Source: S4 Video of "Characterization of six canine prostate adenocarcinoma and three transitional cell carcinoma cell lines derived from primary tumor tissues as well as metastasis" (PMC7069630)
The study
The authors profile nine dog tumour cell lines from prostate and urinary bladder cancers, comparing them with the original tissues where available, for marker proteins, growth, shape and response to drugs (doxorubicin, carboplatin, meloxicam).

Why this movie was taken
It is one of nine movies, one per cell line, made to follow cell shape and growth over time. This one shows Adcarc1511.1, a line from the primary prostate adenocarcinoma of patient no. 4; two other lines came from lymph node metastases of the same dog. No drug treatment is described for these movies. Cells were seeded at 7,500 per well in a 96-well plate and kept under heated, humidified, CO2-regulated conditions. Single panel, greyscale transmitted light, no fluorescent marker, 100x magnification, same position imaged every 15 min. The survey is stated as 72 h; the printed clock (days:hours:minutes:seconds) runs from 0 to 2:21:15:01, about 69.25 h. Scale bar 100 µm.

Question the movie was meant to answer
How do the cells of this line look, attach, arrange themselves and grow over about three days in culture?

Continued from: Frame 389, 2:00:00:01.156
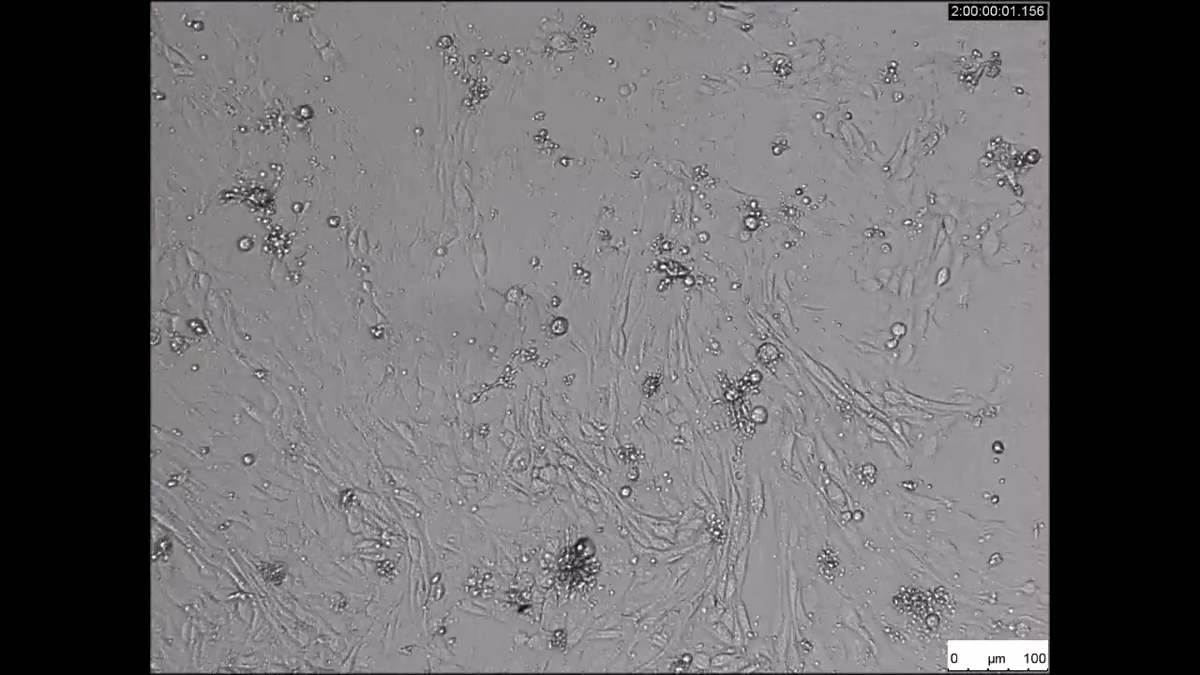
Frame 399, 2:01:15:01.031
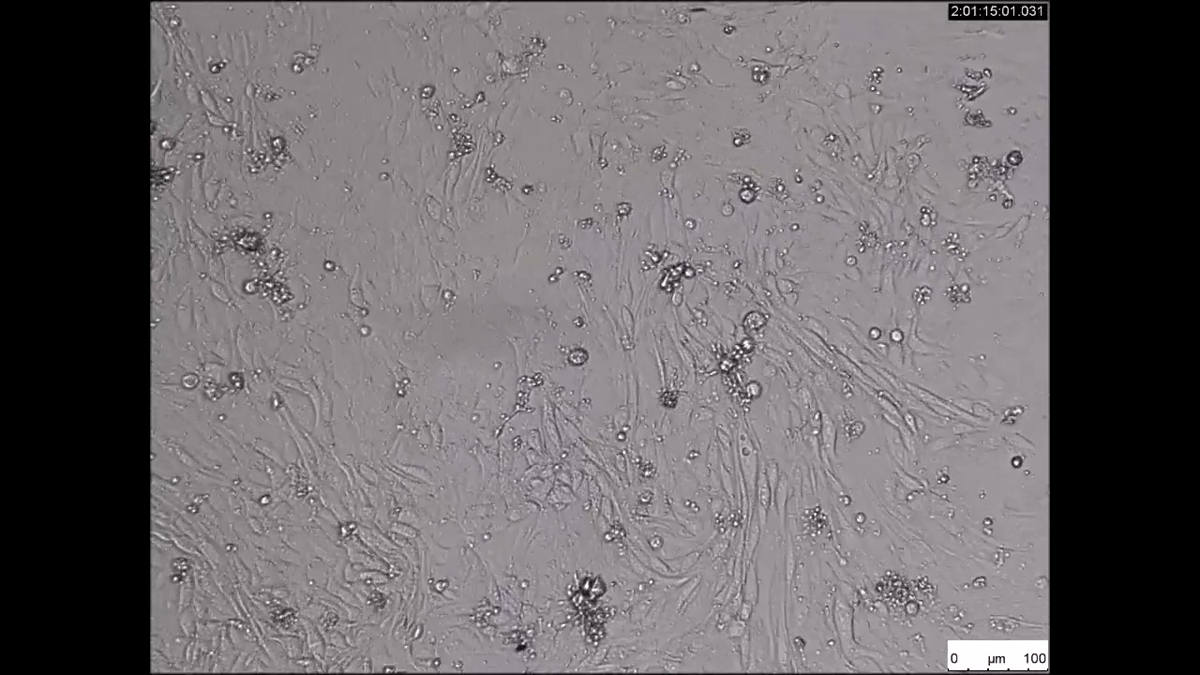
The vortex keeps turning in the same sense, and its core now shears sharply. Clumps on the left flank descended about 35-55 µm in 75 minutes and a small dark body inside the whorl also sank, while the pale balloons and beaded cluster about 100 µm beyond it rose about 20-35 µm. The clump above them barely moved, as expected near the pivot. The crawling cells beneath probably transport this dead material through adhesion and friction.

Shear and tension keep reshaping the cords. Cells below the rising cluster have drawn into long, straight parallel strands, while the curved fan feeding them opened into separate cells. A bent cord has sharpened at left, so condensation is shifting between places.

Death continues. The large dark cluster lost much of its bead halo and became a narrow clump, probably by shedding or regrouping fragments. At right, an oval refractile cell persisted to about 48.75 h, then granular clumps occupied its place, suggesting fragmentation. Two touching pale spheres separated without spreading, so they give no evidence of division.

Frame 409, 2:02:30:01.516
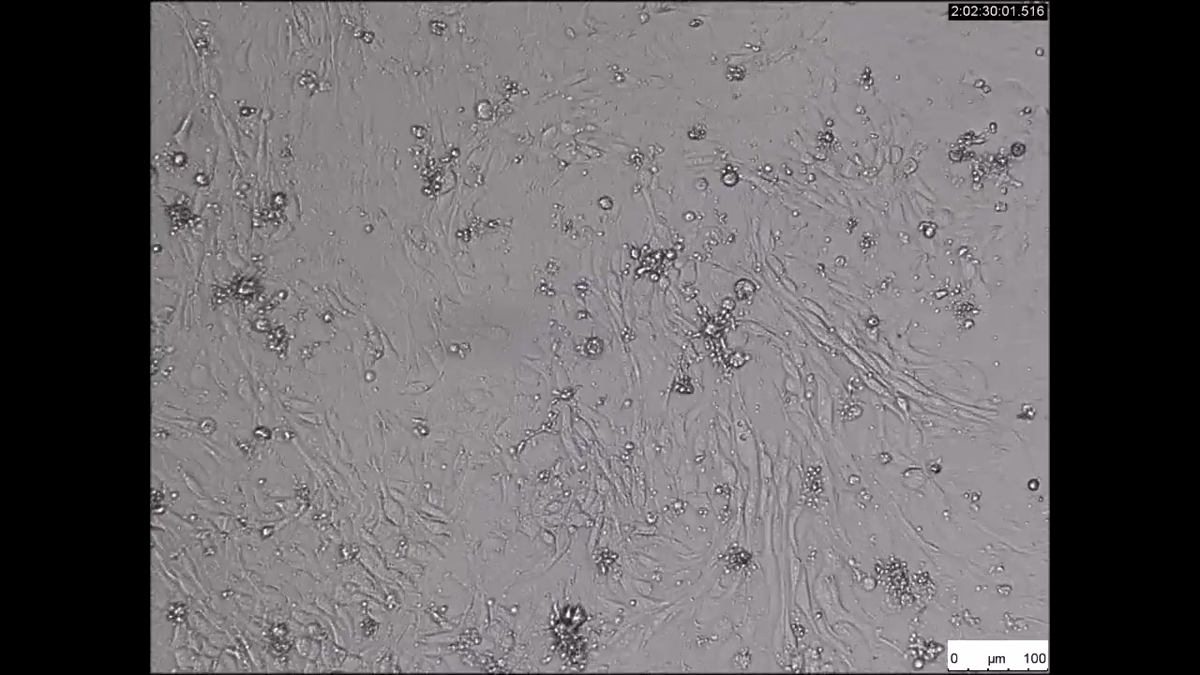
The vortex now shows all four arms of its circulation. Dead clumps on the left flank sank about 40-65 µm, the balloons and beaded cluster rose about 40 µm, the clump above slid about 30 µm toward the descending side, and the granular body inside the whorl stopped sinking and drifted toward the rising side. The pivot therefore lies between those last two. The rising flow weakens to the right and reverses near the small round particle, which moved down and outward, so another shear zone borders it.

Tension appears to be shifting again. The diagonal cord's cells have become rope-like and sharply outlined, while the bent cord at left has faded, probably as its cells re-spread. The straight strands look wavier, which could reflect relaxation or compression.

Death continues: the lower balloon has given way to a beaded crescent, suggesting collapse, and a beaded rosette now sits where curved and straight strands meet. No division is clear.

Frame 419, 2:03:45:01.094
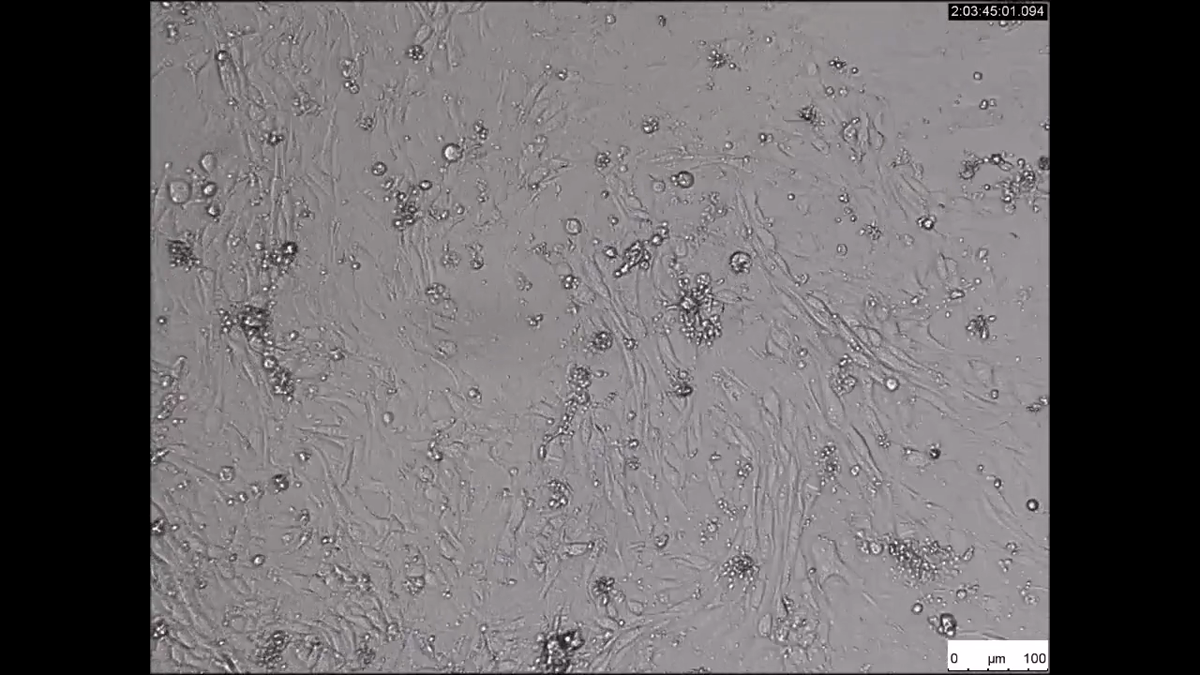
The vortex keeps its sense of rotation while its core nearly stalls. Left-flank clumps sank about 30-50 µm, the beaded cluster rose about 25 µm, and a dark sphere above crossed roughly 50 µm toward the descending side. The small dark body inside the whorl held its place, so the pivot lies near it. The elongated clump at the top tilted from near horizontal to oblique, as the circulation would turn it.

The descending stream is also converging: debris on its outer side drifted inward while clumps from the pivot side moved toward it. The elongated cells between now run parallel to the flow, probably through crowding and shear. By contrast, the diagonal cord has lost contrast at its far end, suggesting cells there re-spread as tension eased.

Death continues. Near the left edge a pale body swelled into a large balloon over about 45 minutes, fitting membrane failure, a beaded chain became prominent inside the whorl, and the lower-right cluster loosened. No division is clear.

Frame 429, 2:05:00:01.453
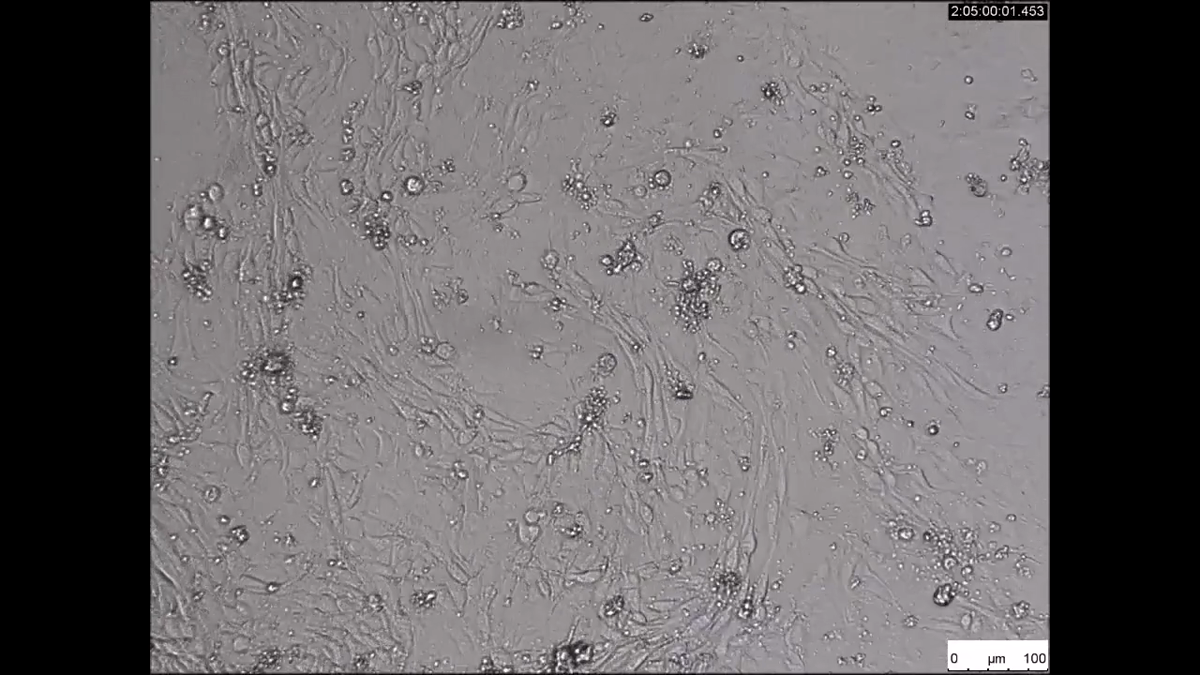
The vortex's pivot is drifting toward the beaded cluster. Left-flank clumps still sank about 30-50 µm and the top clump with its neighbouring sphere moved down toward the descending side by a similar amount. The beaded cluster and the balloon beside it rose only about 15-25 µm, yet clumps farther out on the rising side still climbed about 25-30 µm, so the rising arm has moved outward rather than stopped. The small dark body near the old pivot again barely moved.

Below the pivot, the sheet has organised a new arc. From about 52.25 h, mixed-angle cells turned into a curved band linking the descending stream to the beaded chain, where their tips converge. Shear from the turning flow and pulling between neighbours probably align them, and the chain shortened as if gathered there. The straight strands also narrowed into a tight bundle, while the diagonal cord frayed into finer strands, so tension is being redistributed.

Death continues. The swollen balloon at the left edge persisted until about 52.5 h, then gave way to smaller bodies, fitting rupture; a granular body above the chain swelled and paled. One cell beside the straight strands showed a plate-like band at 51.75 to 52 h, but only small granular bodies remained there by 52.5 h, so it may have died in mitosis and no completed division is clear.

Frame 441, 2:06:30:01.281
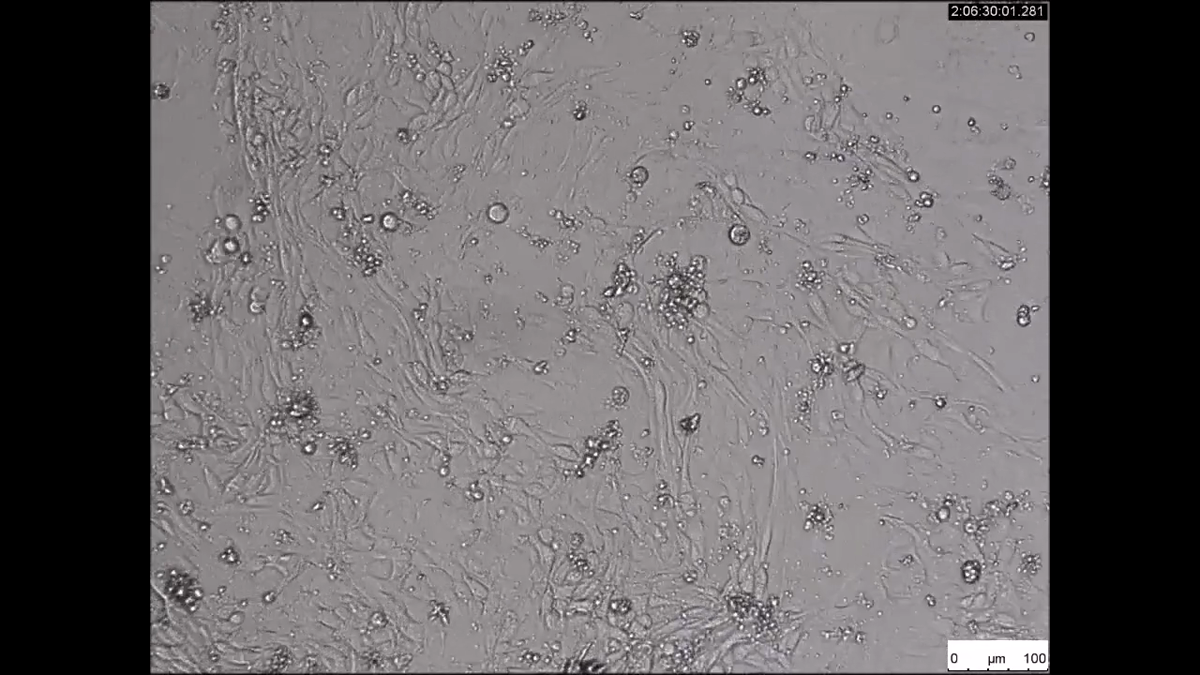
The vortex has lost its former centre: the small dark body that marked the pivot now sinks about 30 µm with the beaded chain and pale body beside it. The beaded cluster has stopped rising, so the pivot has probably shifted toward it. The left flank keeps descending about 30-50 µm, while clumps at the far right drift about 35 µm outward.

Between these diverging regions the diagonal cord has broken into fainter segments, probably because stretching let its cells slip apart and flatten. The lower arc has also loosened, so it was transient. Elongated cells on the descending side instead form a longer curved bundle, and others splay into a fan below the left stream, consistent with shear and local traction.

A dense dark cluster appeared abruptly near the lower left by about 54 h. It may have floated in, so debris does not strictly record local death. The balloon at the bundle's tip was lost, fitting collapse. A smooth touching pair in the left stream replaced a granular body within 15 minutes, so it is more likely swollen, dying bodies than daughters.

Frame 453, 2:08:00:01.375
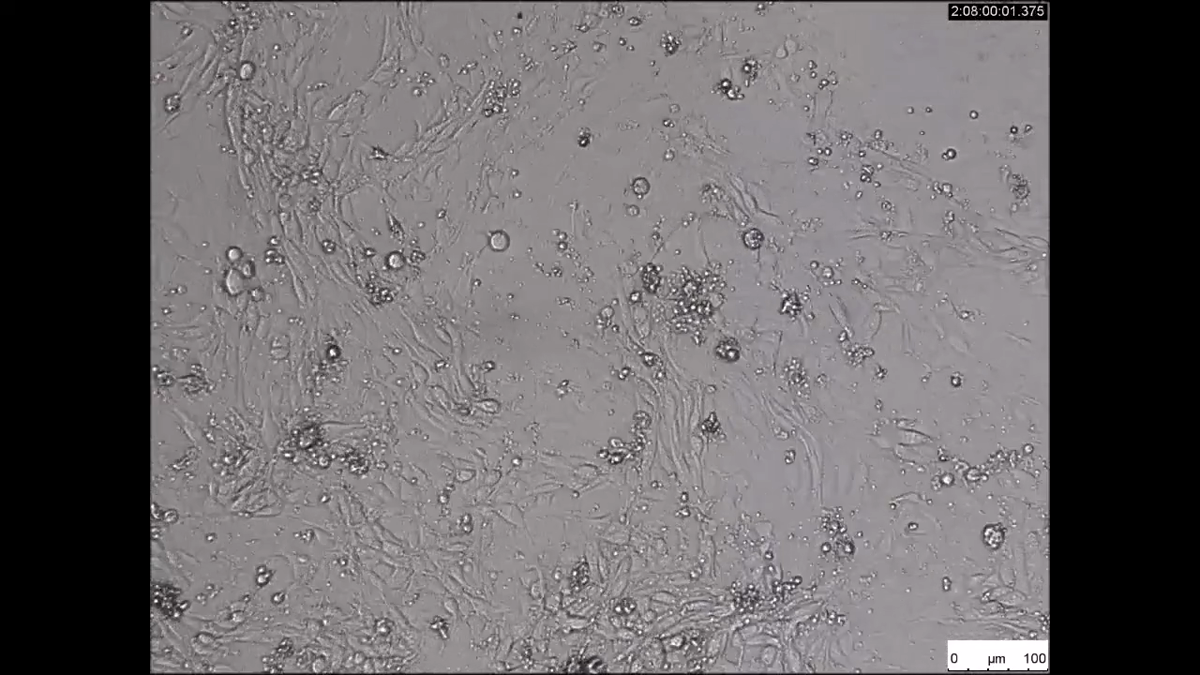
The sheet has regained a circulation, now a broader, slower loop centred close to the beaded cluster, which supports the suspected pivot shift. Left-flank clumps sank about 30-50 µm, the small dark body and beaded chain below the cluster moved about 20 µm outward, and lower-right clumps rose about 20-35 µm. The bottom margin barely moved, so it must shear against the cells above.

The flow is remodelling the strands. The long outer strand lost its visible link to the lower cluster by about 55.25 h, and its free end drew back into an arc, as expected if an anchored, tensed bundle was released. The inner strands instead packed into a wavy parallel bundle.

Death continues: a beaded string beside the beaded cluster at 55.25 h condensed into a dark refractile ball by 55.75 h, probably a retracting apoptotic cell or a shed fragment. One clump hopped about 50 µm in 15 minutes, so it had probably detached and does not report sheet flow. A new round body at upper left could be mitotic or dying.

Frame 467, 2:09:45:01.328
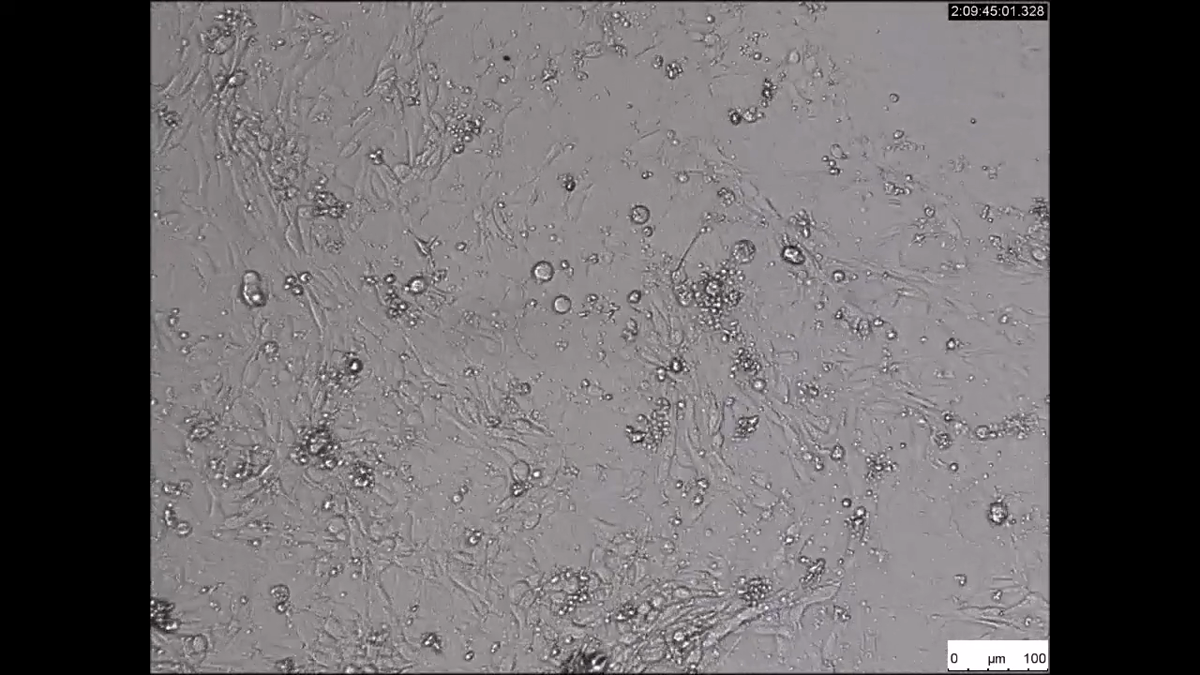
The circulation persists but is becoming an open loop. Left-flank clumps now sink only about 15-35 µm, slower than before; material below the beaded cluster drifts outward and lower-right clumps rise. Cells above that cluster, however, descend about 30 µm toward those rising ones, so the two streams converge instead of turning together.

Shear is strong beside the rising arm: one debris cluster split into two parts that drew about 60 µm apart. The curved strand above it lost its lower tail, while its remaining cells formed a diagonal bundle, probably by sliding and re-spreading. Bottom-margin cells aligned into a new arc.

The dark refractile ball noted earlier became a beaded rosette within 15 minutes, supporting apoptotic blebbing. Another beaded clump condensed into a smooth ball by 56.5 h, so beading and compaction need not follow one order. At left, swollen touching bodies collapsed into a narrow, dark-ended one by 57.75 h, probably settling the earlier pair as dying. The upper-left round body became rough, also favouring death. No division is clear.

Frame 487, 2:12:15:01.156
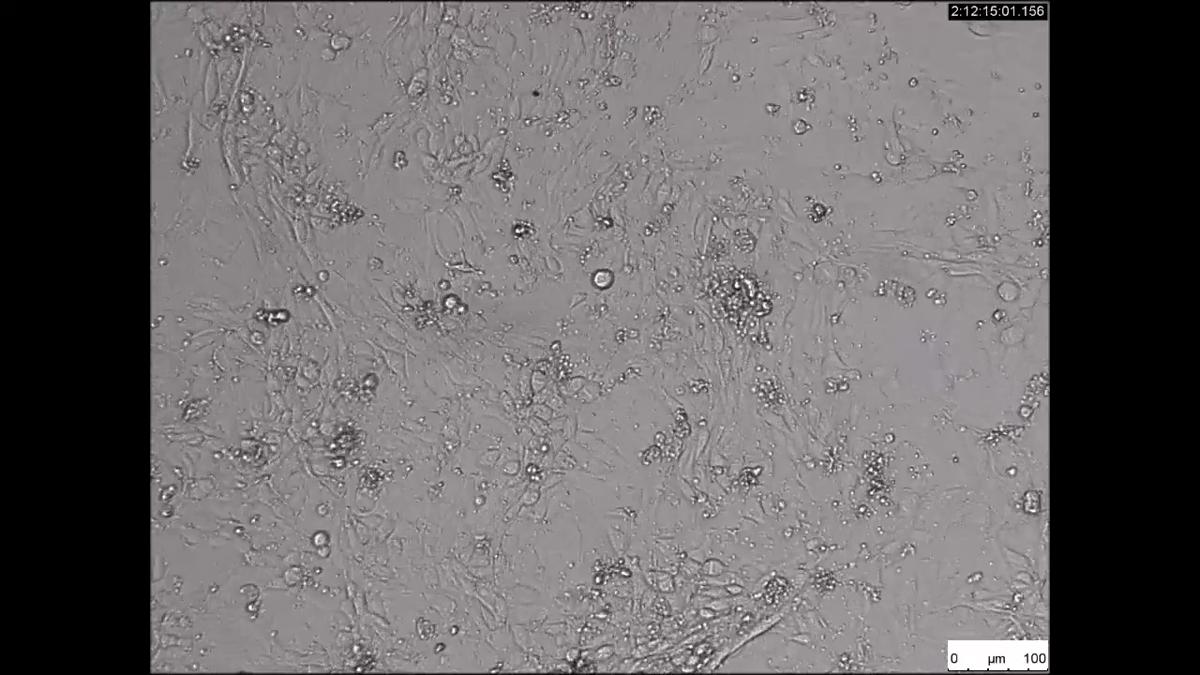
The circulation has given way to a broad drift across the sheet. Left-flank clumps, which had been sinking, now move about 10-25 µm toward the centre, while clumps above the beaded cluster and the surviving balloon travel about 50-65 µm. The bottom margin barely follows and one lower-left clump moves the opposite way, so this is uneven flow, not a stage shift.

The uneven motion stretches the cells below the beaded cluster. A clump at their lower end sank about 50 µm while the cluster kept its level, and the wavy bundle between them became longer, straighter strands. At upper left, elongated cells sharpened into a cord, probably under tension. At the bottom, part of a bundle opened into broader cells.

Death continues. The lower balloon vanished within 15 minutes, fitting rupture, and the swollen left body broke into dark fragments by 59 h. An oval refractile body drew up to the beaded cluster, which then became denser, probably by collecting debris. No division is clear.

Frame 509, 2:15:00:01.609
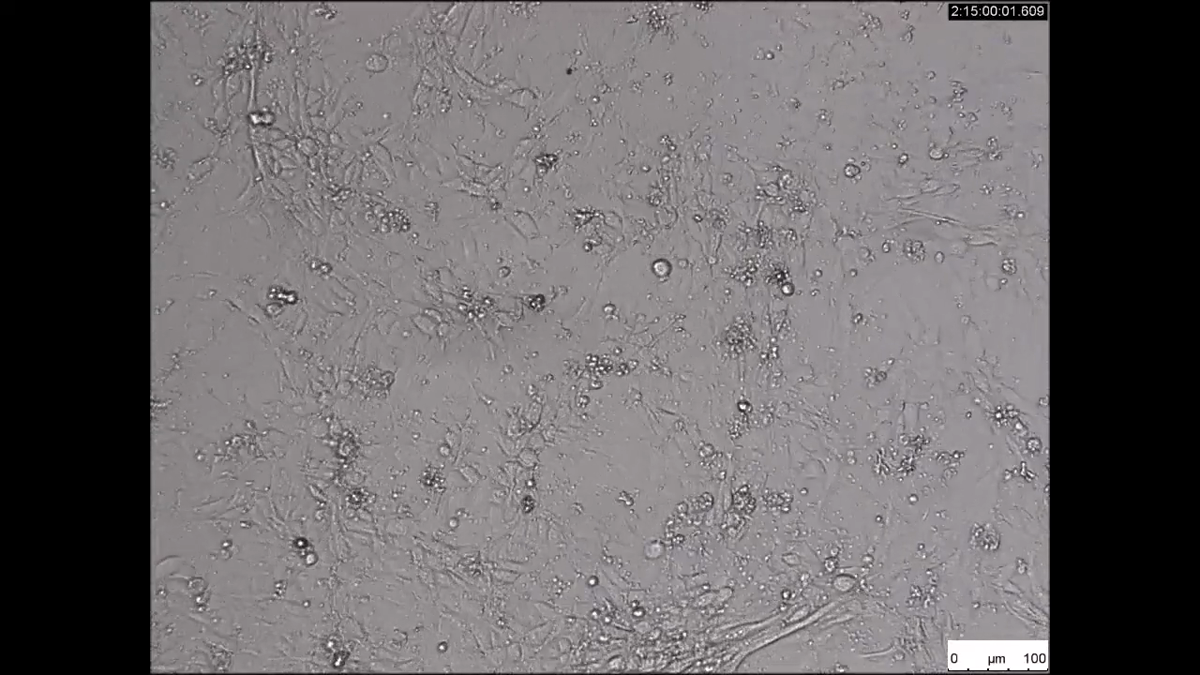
The sheet is pulling apart across its middle. Above the centre, clumps and the surviving balloon keep drifting about 50-75 µm toward the beaded cluster's side, while the beaded group below that cluster sinks about 70 µm. The large beaded cluster divided by 62.5 h into upper and lower groups that separated further, so it was a loose aggregate riding on cells moving apart. The straight strands beneath it drew into one narrow strand near 62 h, then largely lost contrast, probably as cells slipped apart and re-spread; whether the sheet tore is unclear.

At the bottom margin, by contrast, elongated cells packed into a thick, sharply outlined rope. Contractility probably concentrates tension there, and may help draw the cells above downward.

At upper left, two touching round bodies appeared by 61 h and stayed rounded for about two hours, becoming more refractile. Division is possible, but failure to re-spread favours dying cells. One lower-left pale sphere became dark and refractile, consistent with death.

